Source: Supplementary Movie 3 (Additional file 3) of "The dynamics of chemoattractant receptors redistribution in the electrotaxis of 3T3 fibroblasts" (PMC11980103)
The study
The authors place cultured mouse 3T3 fibroblasts in a chamber, apply a direct current electric field, and test how membrane receptors and ion channels contribute to electrotaxis, meaning cell movement directed by the field.

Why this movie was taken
It adds a view of the actin cytoskeleton to the description of how cells respond when the field is applied and reversed. The cell expresses LifeAct-TagGFP2, which labels F-actin. Left panel (EPI, green): epifluorescence. Middle (TIRF, red): the same label imaged by TIRF, which shows only the part close to the glass. Right: overlay of the two. One frame per minute for 3 h 20 min; clock in hrs:min. No field for the first 10 min; then 3 V/cm with the cathode on the right for 60 min, on the left for 80 min, and on the right again until the end. Plus and minus signs mark the anode and cathode sides. Scale not given.

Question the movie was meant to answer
Does the actin cytoskeleton change when the field is applied or its polarity is switched, and if so where in the cell and how soon?

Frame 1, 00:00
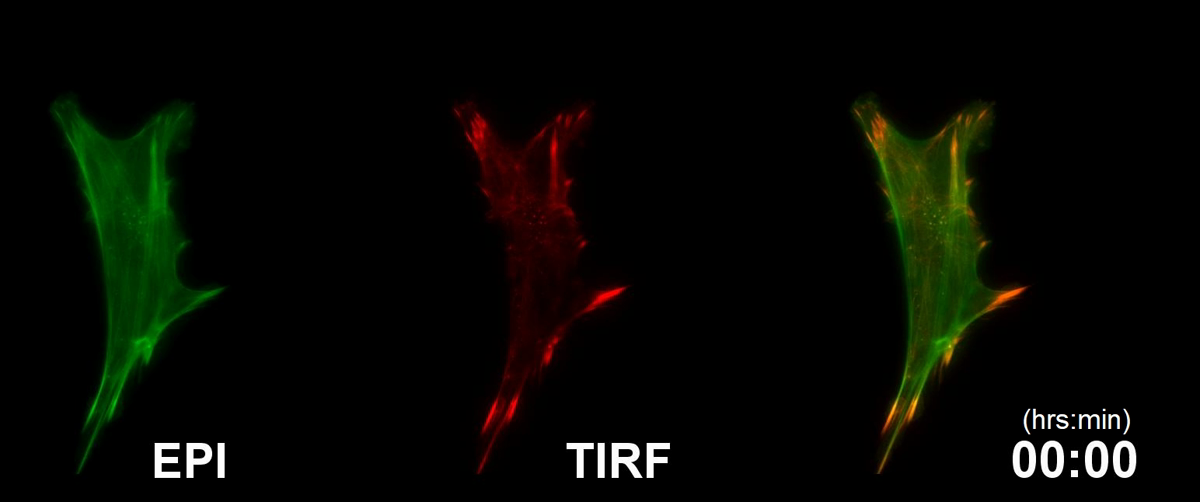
A fibroblast crawls by polymerising branched actin to push its membrane outward, anchoring the new edge through integrin adhesions, and pulling on those anchors with myosin-driven stress fibres until the rear lets go. LifeAct marks the F-actin in this machinery. Epifluorescence reports the whole cell, while TIRF picks out filaments close to the glass, mostly where bundles come down to the substrate. Adhesion proteins themselves are unlabelled. The experiment asks whether a direct current field, probably acting through redistributed or activated membrane receptors and channels, can bias where this actin assembles, and whether reversing the field moves it.

With no field yet, the cell is well spread, firmly anchored and under tension. Long stress fibres run along its body, and its edges bow inward between anchored corners, as expected when contractile bundles pull between fixed points. TIRF signal is strongest in short streaks at the two upper corners, the side spike and the narrow lower tail, probably fibre ends at focal adhesions. Faint fringes at the upper corners may be small lamellipodia, but no broad leading edge dominates. Small puncta under the cell centre could be endocytic actin or other small actin foci. The long axis lies roughly across the coming field, so one long flank will face the cathode and the other the anode.

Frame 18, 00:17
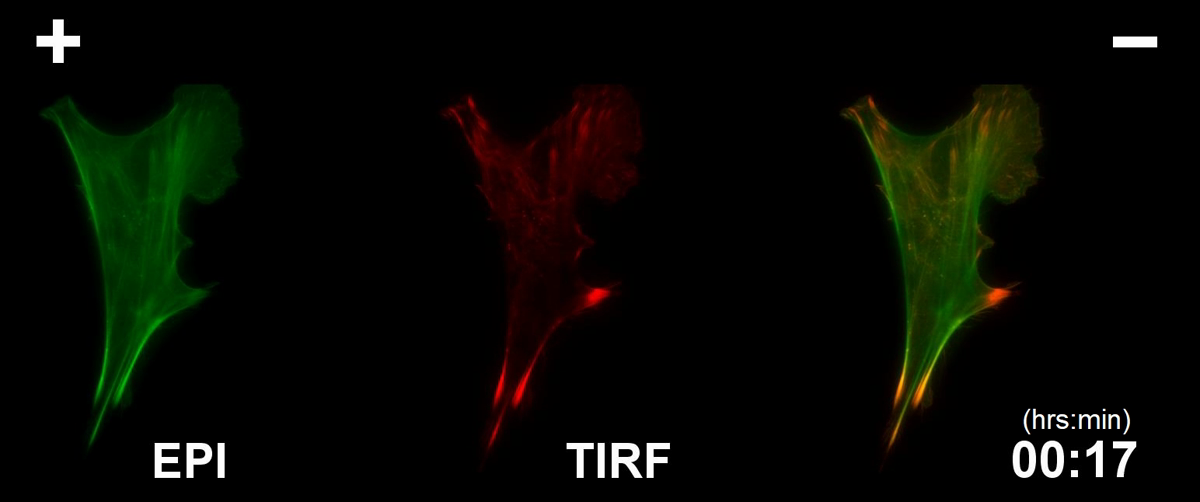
The cell has built a large lamellipodium on its cathode-facing side, the first clear polarisation in this movie, but the protrusion began before the field. During most of the field-free minutes the outline barely changed; then from about 00:07 the fringe at the upper cathode-side corner began to ruffle and widen, and a second small ruffle appeared below it by 00:08. After field onset at 00:10 the growth continued without a pause and sped up, adding area roughly one and a half to two times faster between 00:11 and 00:17 than between 00:06 and 00:10, while the ruffle below merged into it to make a broad fan. Its diffuse F-actin, also visible in TIRF, fits a thin branched network spreading close to the glass, probably driven by local Rac and Arp2/3 activity. Streaks at its base suggest adhesions anchoring the older edge.

The response is local: the lower cathode-side spike shortens onto a compact actin patch instead of spreading, so the field may have amplified a corner already protruding. Meanwhile the anode-side corner narrows and its TIRF streaks weaken, and from about 00:13 the tail tip draws in by several percent of the cell's length, while the long stress fibres persist. Because the fan started on its own, onset alone cannot show that the field caused it; reversal is the better test.

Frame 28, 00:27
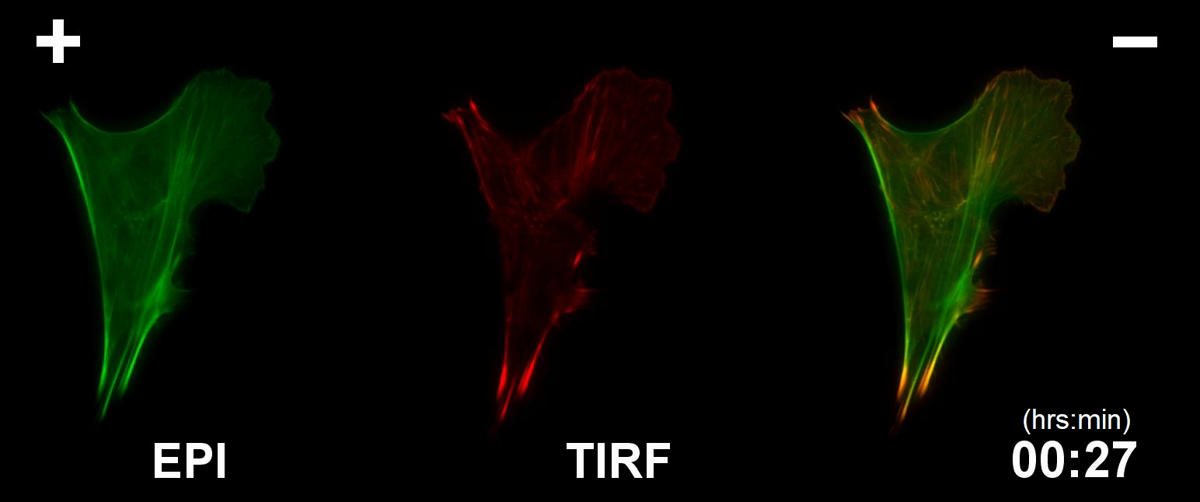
The cell commits its protrusive activity to the one cathode-side lamellipodium, which advances steadily and a little more slowly toward the end. Some apparent gain at its top is just the image border no longer cutting it off. A thin F-actin rim and scalloped margin suggest that assembly continues at the edge, with local pauses. Behind it, fine radial fibres and longer TIRF streaks appear in line with the body's stress fibres, probably as new adhesions mature and couple the front to contractile bundles.

A smaller lamellipodium lower on the same flank widens until about 00:22, then shrinks, so facing the cathode does not ensure stable protrusion; competition for actin or Rac activity, or poor adhesion, could explain this. The lower spike draws in as its dense TIRF patch thins into strands, suggesting adhesion release under tension. The tail tip shortens, but bright TIRF streaks there and at the anode-side corner show the rear still anchored: the cell is stretching more than translocating.

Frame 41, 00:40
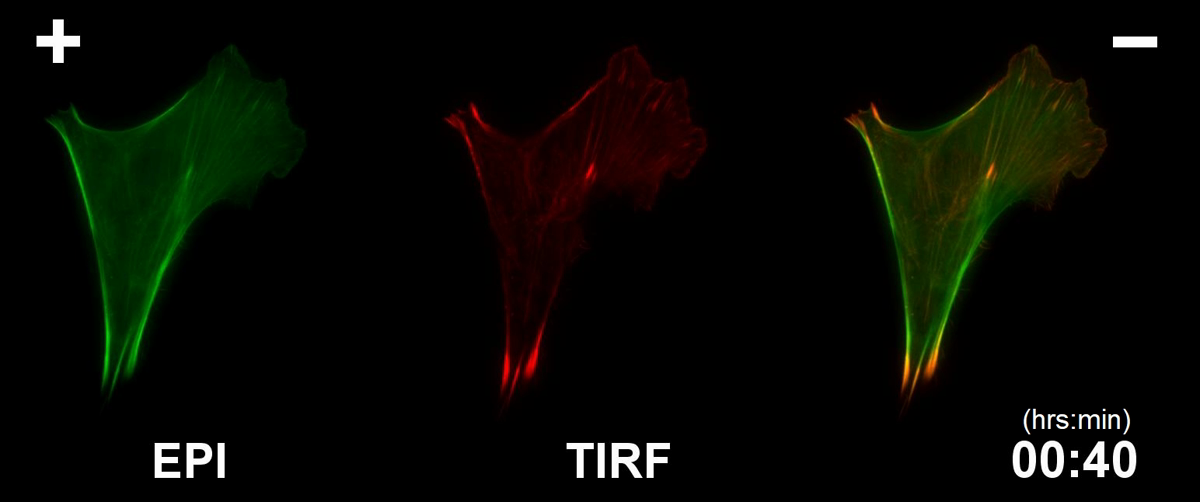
The cell is clearing its cathode-facing flank of side anchors and turning its one lamellipodium into an anchored, load-bearing front. The lower spike's TIRF patch is nearly gone by 00:29, and the streak above it fades until it disappears around 00:36. The flank then pulls into a smooth inward curve lined by a continuous stress fibre, as expected if adhesions released and the tensed edge snapped straight between the remaining anchors.

The lamellipodium gains ground toward the cathode until about 00:34, then nearly stalls there while its upper tip keeps extending, so protrusion follows cell shape as well as the field. Its smooth margin becomes angular, radial fibres fill it, and TIRF streaks brighten at its base and appear near its edge. Probably new adhesions are maturing, and contractile bundles now oppose branched-actin growth.

The tail tip shortens slightly, but strong TIRF streaks there and at the anode-side corner persist. Rear release probably limits translocation.

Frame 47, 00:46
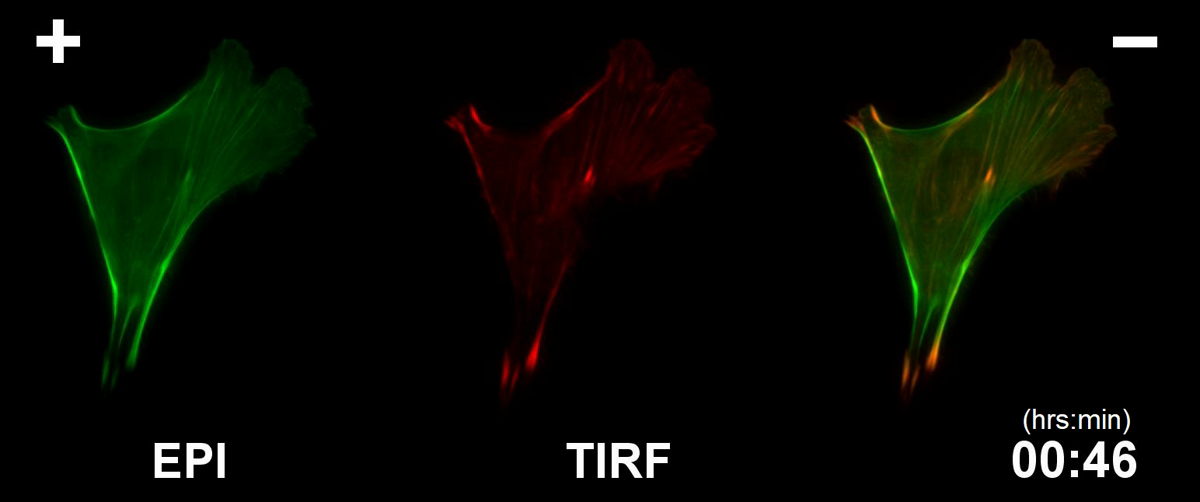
The tail partly gives way, after minutes of steady pull. Its three anchored bundles hold almost unchanged through 00:45. By 00:46 the anode-side and middle bundles have recoiled toward the body, their ends bunched into dense F-actin and joined to the tail tip only by faint strands. Their TIRF streaks, dimmer, remain on the glass almost where they were, so the failure was probably in the bundles or their link to the adhesions rather than clean adhesion release. Rupture under myosin tension fits a change completed within one frame interval better than gradual disassembly does. The cathode-side bundle stays continuous and anchored, so the tail is not yet free.

Before this rupture, the lamellipodium was already gaining slowly toward the cathode, so rear release did not trigger that advance. A cleft deepens between its two lobes, while its lower margin withdraws, leaving fine spikes that are probably retraction fibres. Protrusion is narrowing onto adhesion-backed sectors. The anode-side corner still holds.

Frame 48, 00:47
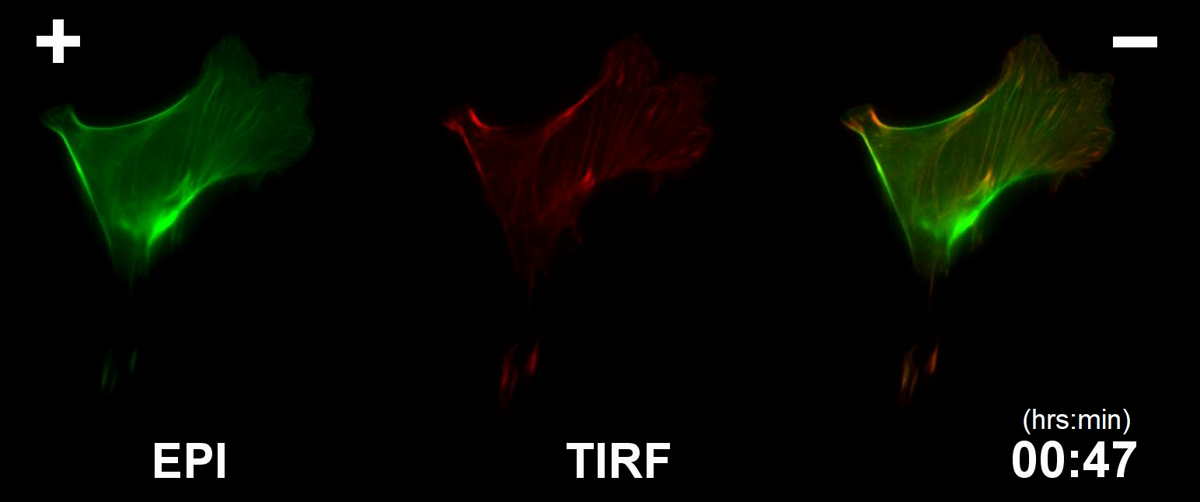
The tail's last load-bearing bundle has now failed, and the cell body recoils from its rear anchorage. Once the other two bundles had given way, the cathode-side bundle probably carried most of the myosin-generated load, which would explain its loss within the next minute. Its F-actin collapses into a dense mass along the lower cathode-side flank. This mass is bright in epifluorescence but weak in TIRF, so it probably sits mostly above the glass; compaction of existing filaments fits this speed better than new assembly. The streaks at the old tail tip stay in place, dimmer, with only a faint strand trailing from the body toward them, so actin-containing remnants remain stuck where the adhesions were. This again suggests breakage above the adhesions.

The recoil runs along the tail, largely across the field, so stored tension sets its direction. The lamellipodium hardly moves and the anode-side corner still holds, so tail release has not yet produced a forward surge.

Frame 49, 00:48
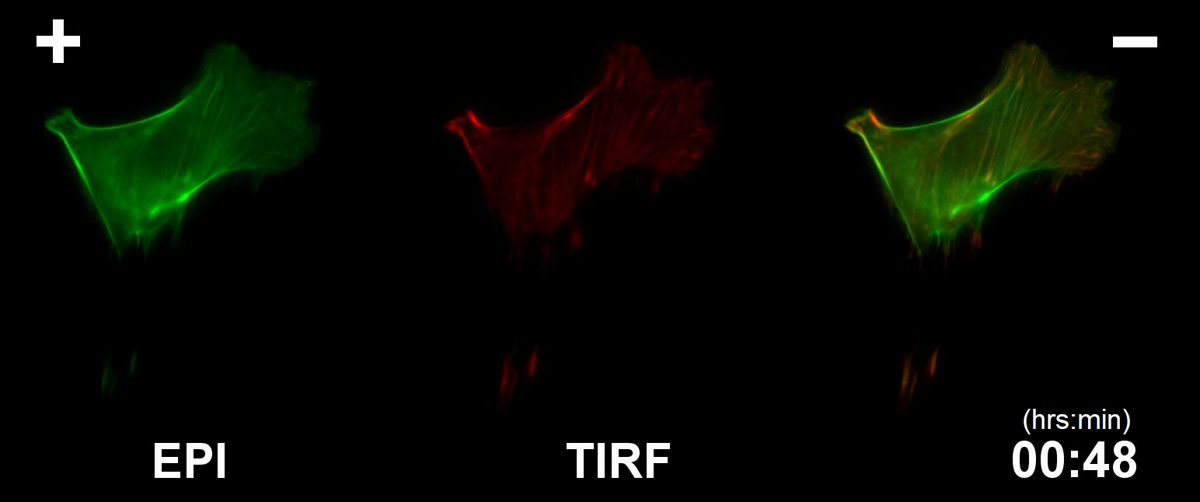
The cell is now dismantling or redistributing the actin that piled up during recoil, while its new rear margin settles. The dense F-actin mass on the lower cathode-side flank shrinks within a minute to two small foci along the edge bundle, and the lower body becomes hazier in epifluorescence. With tension lost, the collapsed bundles have probably been severed and depolymerised, perhaps by cofilin, or have spread into the thicker rear; LifeAct also binds monomeric actin, so the haze need not be filaments.

Recoil has slowed: the rear draws in only a little further, leaving a blunter margin fringed with short spikes. These are probably retraction fibres, and faint TIRF signal at some suggests small contacts with the glass. The trailing strand is no longer visible, yet the remnants at the old tail site stay put, now apparently detached. The anode-side edge bundle and corner still hold and the lamellipodium barely changes, so there is still no forward surge.

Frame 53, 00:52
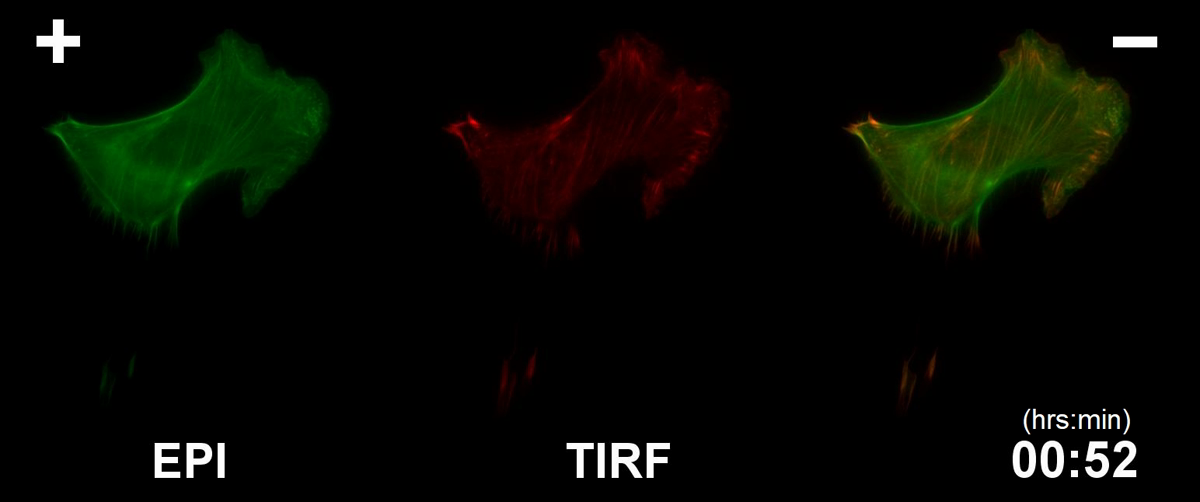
The cell now makes the renewed advance that had been missing, about two to three minutes after its tail failed. From about 00:50 the lamellipodium rounds out toward the cathode, and its lower corner, previously withdrawing, grows a new lobe that curls back beside the body. TIRF streaks brighten along this margin, so new adhesions are probably forming just behind it. In other cells, rear release lowers membrane tension and promotes protrusion; freed actin monomer could also help here. The order fits, but since the lobe spreads partly across the field, the field alone does not explain its direction.

The rear also relaxes. Its dense actin focus fades, and the anode-side edge bundle, still taut at 00:51, dims sharply by 00:52 as the margin bulges beyond it with fine spikes. The bundle has probably lost tension or begun disassembling. A small cathode-side rear foot gains TIRF signal, suggesting fresh contact, while the anode-side corner narrows but stays anchored.

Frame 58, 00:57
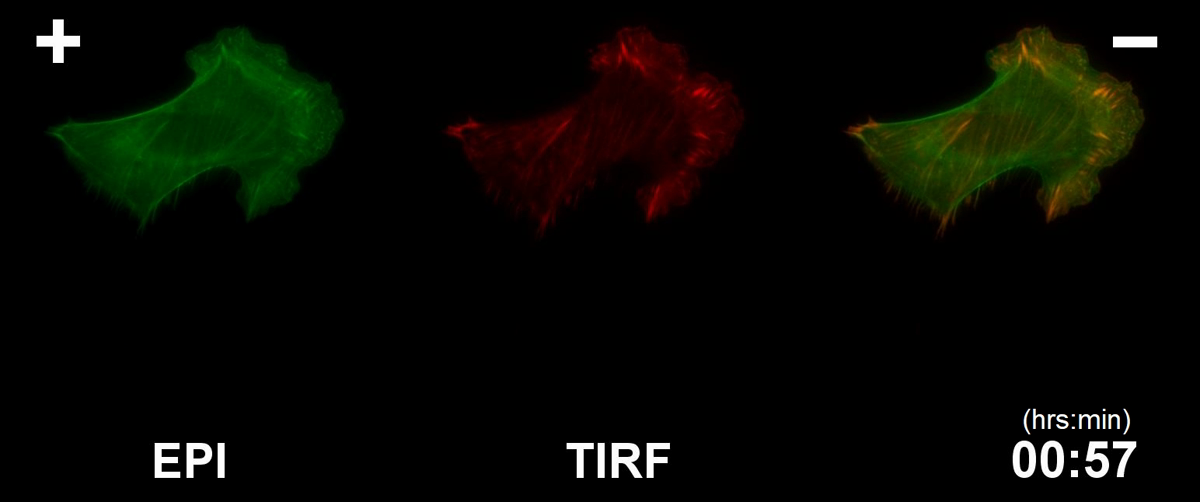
The cell is spreading its front on a growing band of adhesions, without yet moving its whole body. The lamellipodium advances toward the cathode, fastest after about 00:54, and TIRF streaks just behind its margin lengthen and brighten while staying nearly in place. This fits a molecular clutch: adhesions probably grip retrograde-flowing actin, so polymerisation pushes the edge beyond them. The upper lobe also spreads back toward the anode and the lower lobe widens, so released tension or available actin probably contributes alongside the field.

The rear reorganises its anchorage. The cathode-side foot loses its TIRF signal by 00:53, so that contact was transient, and a neighbouring spike strengthens into the new rear corner as the flank curves inward. The anode-side corner dims in TIRF but barely moves.

The old tail remnants stay on the glass at least through 00:54, having lost only about two-fifths of their TIRF signal since the tail failed, so any disassembly of this abandoned actin is slow (bleaching could also dim it). Their absence from 00:55 is not biological: the lower border of the image cuts them off, and a faint upper end of the strand still attached to them remains visible.

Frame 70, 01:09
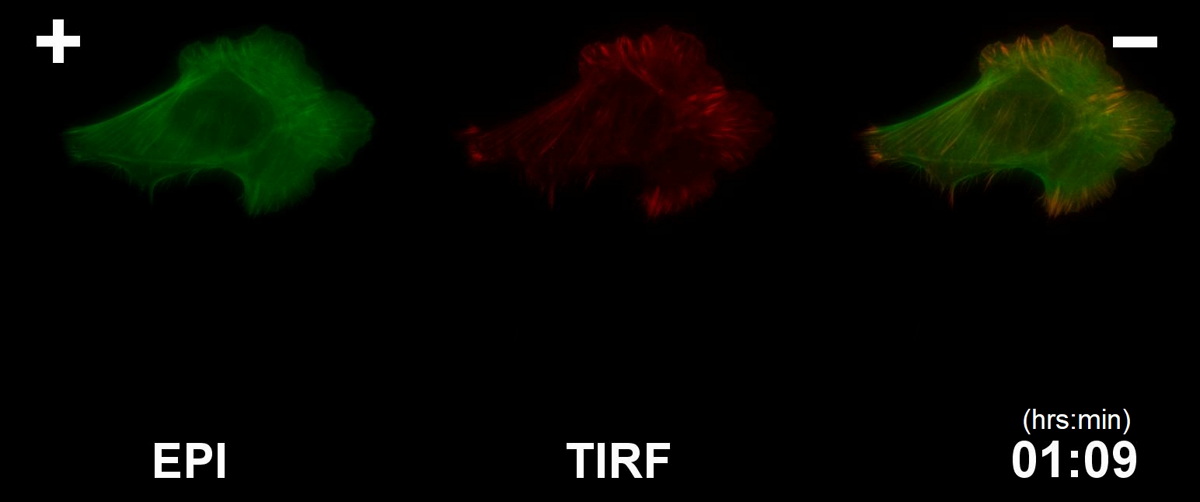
The cell is now translocating: its rear gives way as its front finishes an advance toward the cathode. The lamellipodium's tip keeps advancing until about 01:08, and TIRF streaks multiply into radial rows behind it and around the upper lobe, so new adhesions probably support a broader front. Protrusion is already losing strength, however. The area gained each minute on the front falls by more than half between about 01:03 and 01:07, the advance narrows to a central tongue, the lower lobe's smooth sheet thins behind radial streaks, and from 01:07 gains and losses balance. Branched-actin growth is probably being matched by retrograde flow and adhesion-linked contraction.

The newer rear corner loses its TIRF anchorage between about 01:01 and 01:05, and its margin draws up behind thin retraction fibres. The anode-side corner, the long-standing brake, then shifts cathodeward; its single bright contact becomes several smaller foci as the region narrows into a tail. Gradual adhesion turnover or sliding fits this better than the earlier sudden rupture.

Stress fibres that crossed the body steeply fade near the glass, while fibres running into the tail become prominent. A dark oval, probably the nucleus excluding actin, stands out more clearly. The cell's long axis now lies close to the field, giving a polarised starting state, but with a stalled front, just before reversal at 01:10.

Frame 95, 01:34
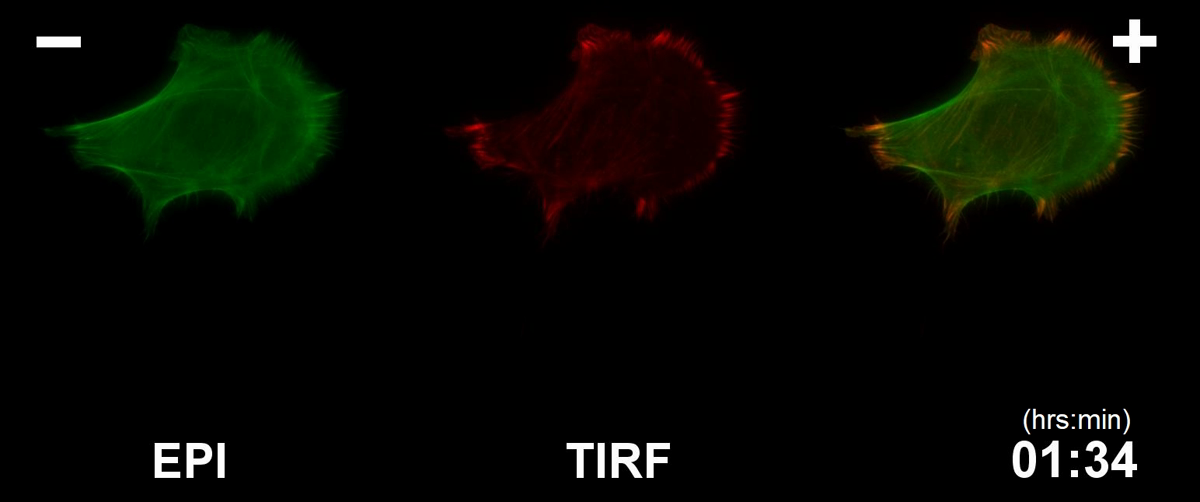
The cell dismantles its old front before building a new one. The front had stalled just before the switch, but its margin turns to steady net loss by about 01:11, within a minute or so, which supports field control of protrusion without proving it. By 01:13 the former lamellipodium, now facing the anode, keeps a smooth F-actin sheet only at its tip; by 01:17 its margin is spiky, and it keeps withdrawing to a rounded arc by 01:34. Branched assembly has probably fallen below retrograde flow and disassembly, leaving adhesion-held bundles and retraction fibres. TIRF streaks concentrate along the margin, so this side retracts while still anchored. F-actin bundles converge behind it, then disperse by 01:34, suggesting transient contraction of the collapsing network. Protrusion is not abolished there: a small lobe spreads from the old front's lower corner from about 01:15, across the field.

The former tail responds later. Its tip goes on slipping away from the new cathode until about 01:18; its TIRF contacts strengthen from about 01:20, a small process appears by 01:22, and this bears a tiny fan by 01:27. A spike on the lower flank also lengthens, partly across the field. These are tentative protrusions; persistent tail bundles and adhesions may delay full repolarisation. The softer image at 01:26 is focus drift, not actin loss.

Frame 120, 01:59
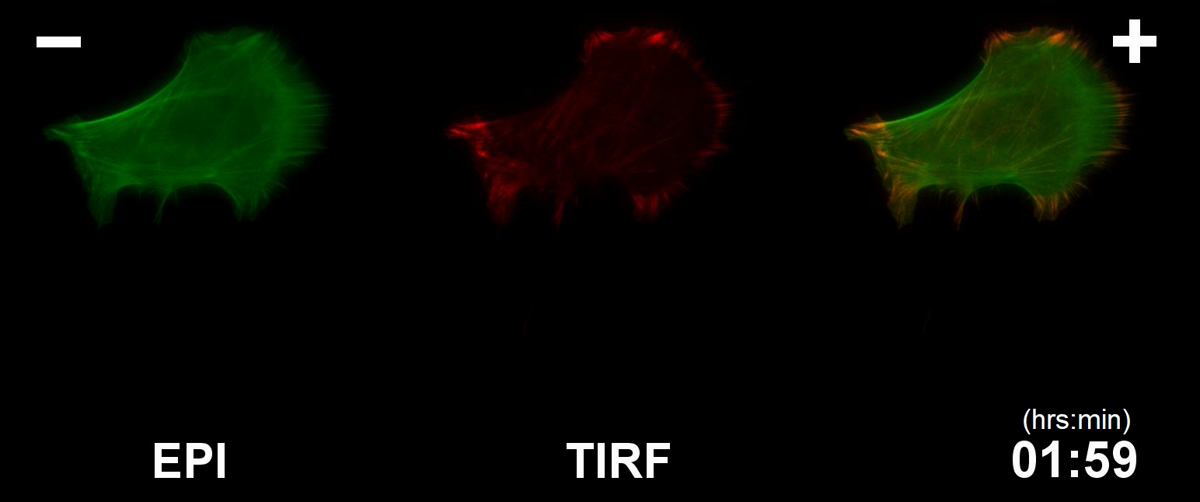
The cell has begun to rebuild protrusion at its cathode end, but 49 minutes after reversal it is still pinned between two anchored ends. The new growth comes from the underside of the former tail, where a small sheet appears by 01:38 and lengthens into a foot. TIRF streaks are visible in it by 01:46 and stronger by 01:59, so branched actin is probably advancing and then being stabilised by new adhesions. The foot extends mostly across the field, perhaps because taut bundles leave the tail tip, which hardly moves, less free to protrude.

Competing sites remain active. A lobe low on the anode half spreads until about 01:46, then becomes a streaked, spiky corner, while the upper cathode-side fringe is lost. The older flank spike thins and shortens, and the edge on either side of it bows inward under tension.

The anode-side margin retracts only slightly, its TIRF streaks weaker but persistent. Adhesion turnover there, rather than sensing, probably now limits reversal.

